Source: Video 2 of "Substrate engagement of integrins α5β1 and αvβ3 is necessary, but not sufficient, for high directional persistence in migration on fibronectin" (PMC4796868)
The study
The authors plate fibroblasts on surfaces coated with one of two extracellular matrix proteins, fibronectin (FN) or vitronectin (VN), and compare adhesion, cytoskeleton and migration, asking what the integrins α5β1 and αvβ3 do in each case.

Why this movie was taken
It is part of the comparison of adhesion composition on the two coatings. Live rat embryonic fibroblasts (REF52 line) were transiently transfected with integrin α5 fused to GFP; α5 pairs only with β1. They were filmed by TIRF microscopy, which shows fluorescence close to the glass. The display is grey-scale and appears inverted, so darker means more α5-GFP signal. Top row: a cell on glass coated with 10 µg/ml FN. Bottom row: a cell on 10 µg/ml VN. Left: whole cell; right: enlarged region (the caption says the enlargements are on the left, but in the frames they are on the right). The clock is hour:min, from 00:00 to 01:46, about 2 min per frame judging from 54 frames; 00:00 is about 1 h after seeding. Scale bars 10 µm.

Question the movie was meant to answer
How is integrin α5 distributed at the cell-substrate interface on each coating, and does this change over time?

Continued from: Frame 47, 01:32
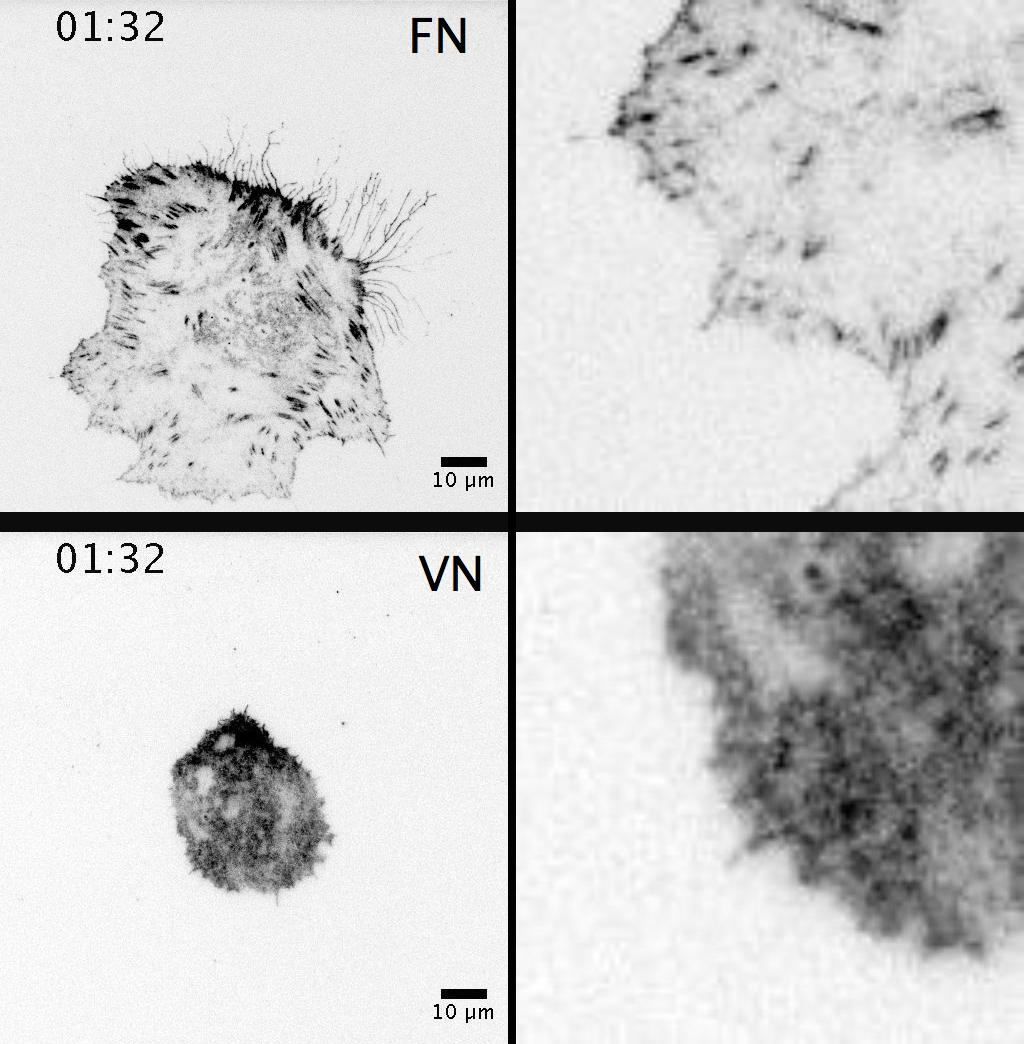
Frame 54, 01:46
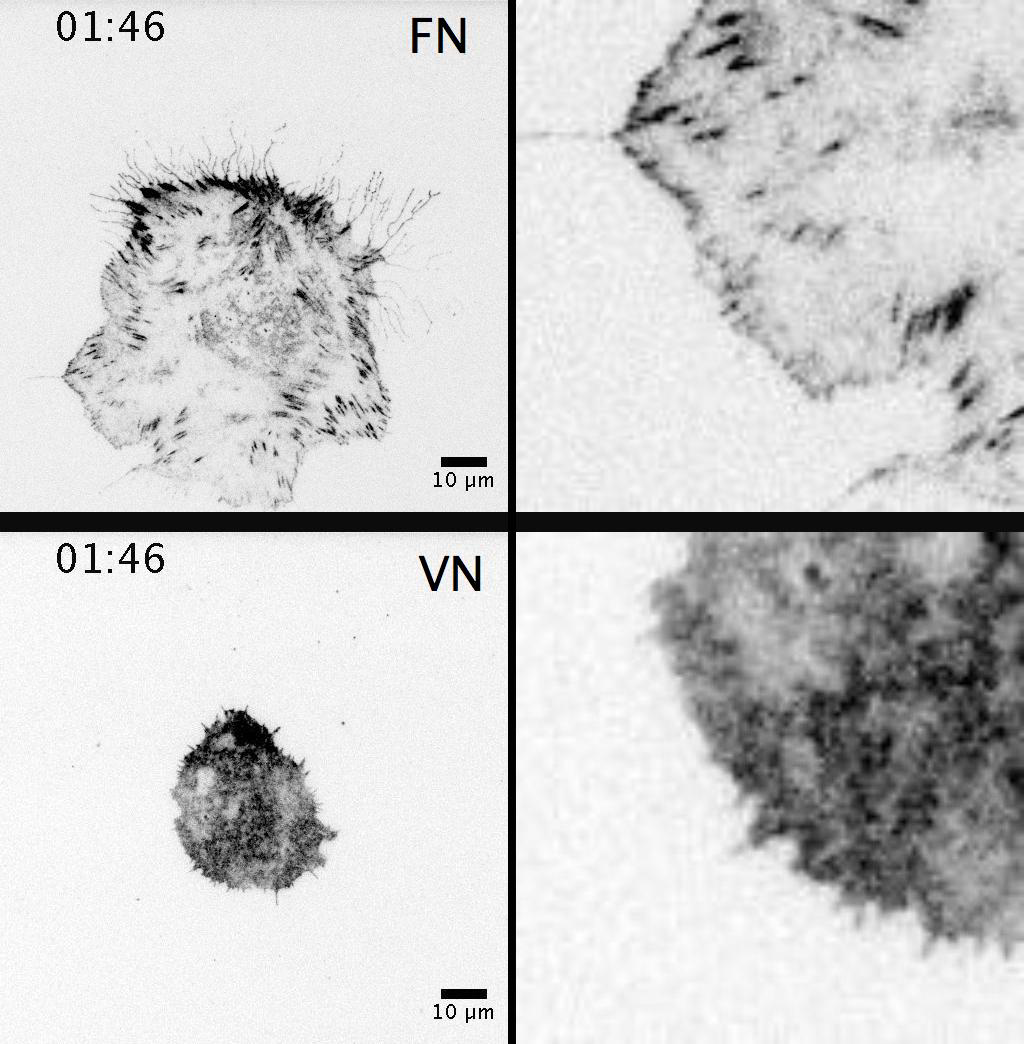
The FN cell keeps withdrawing its upper side, but its front is not settled. The left lobe spreads about 3 µm into the neighbouring cleft, starting by 01:34, and lines its new edge with fine α5 streaks by 01:46. The facing corner of the lower lobe pulls back by at least 6 µm, leaving α5-positive fibres. The left lobe's tip stays pinned, with radial α5 streaks persisting behind it, as expected of loaded adhesions. Streaks beside the cleft coalesce into one heavy plaque, while the old plaque deeper in the lobe fades to a diffuse patch, confirming its turnover. The upper-left edge retracts about 5 µm, and plaques there crowd into its dense band.

The VN cell ends about as small as it began, with transient bulges and two spikes still at their old sites but no α5 plaques. In these two cells, α5 builds and remodels adhesions on FN, yet remains diffuse and mottled on VN throughout; other receptors, probably including αvβ3, must hold that cell.

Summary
Α5β1 links fibronectin outside the cell to contractile actin inside. On FN, the cell already had peripheral α5 dots and radial plaques at 00:00, plus a dense array of small streaks and puncta beneath its centre. That central array thinned over the first 45 min or so while the rim gained α5. From 00:14 to about 01:00 the cell divided into lobes that advanced and withdrew. Fine α5 streaks marked fresh lamella; denser plaques formed where edges slowed, bowed inward or retracted, as expected if contractile load matures adhesions. Adhesions were continually replaced: a marginal band broke up by 01:08, and a long-lived plaque thinned by 01:32 and faded by 01:46. From about 01:00 the upper and right sides mainly retreated, leaving α5-positive fibres, while the lower side mainly advanced. Overall, the upper edge retreated by roughly 15 µm and the lower edge advanced by 20 to 25 µm, so the cell had begun to translocate, although its front was still unsettled at the end.

On VN, the cell stayed about 40 µm across from 00:00 to 01:46. Many spikes came and went, but two kept their sites for most of the film. Its α5 stayed mottled and never formed plaques, so other receptors, probably including αvβ3, held it down; in a companion film of the study, β3 does form plaques in a VN cell.

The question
On FN, α5 lies in discrete adhesions from 00:00, but at first also densely beneath the centre, at about twice the signal per area of the outer 6 µm. By 00:42 the central signal had fallen about 40% and the rim had risen about 30%, with total signal nearly unchanged, so the pattern became peripheral. It then followed edge behaviour: fine streaks at the lower front and a dense upper band at 01:20, plaques with retraction fibres at 01:46. On VN, α5 is diffuse and mottled, with a dense pole, in every frame; no such shift and no adhesion pattern develops.

The movie answers clearly for these two cells, but only partly in general. It shows one cell per coating, with different spreading and possibly different expression. Filming began about 1 h after seeding, so first engagement is missed, and αvβ3 and secreted fibronectin are not visible.

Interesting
1. Retraction fibres keep α5 signal long after the FN cell withdraws (01:20, 01:46). Receptor may remain bound to fibronectin and be left behind. The signal is clear, but binding is a guess, since membrane alone would look similar. In other cells, α5 and ligand-bound β1 concentrate in the migrasomes that form on such fibres, with less α5 on the fibres themselves [PMC5674152]. Comparing a membrane marker with active-β1 antibody staining would test this.

2. Dense plaques gather along concave or withdrawing FN edges (00:54, 01:46). Tension along actin arcs may reinforce α5β1 there, though retraction could simply crowd existing plaques. I am moderately sure of the association, not the cause. Traction microscopy with local myosin inhibition, and photobleaching to measure recruitment, would help separate these.

3. The VN cell keeps a dense α5 pole, nearly fixed pale patches and two lasting spike sites, despite absent α5 plaques. The spikes suggest small anchors built on another receptor; the pole could be folded membrane, a trafficking site or uneven glass contact. Persistence is clear, its cause uncertain. Imaging β3 together with α5, a membrane marker and interference reflection microscopy could distinguish these.

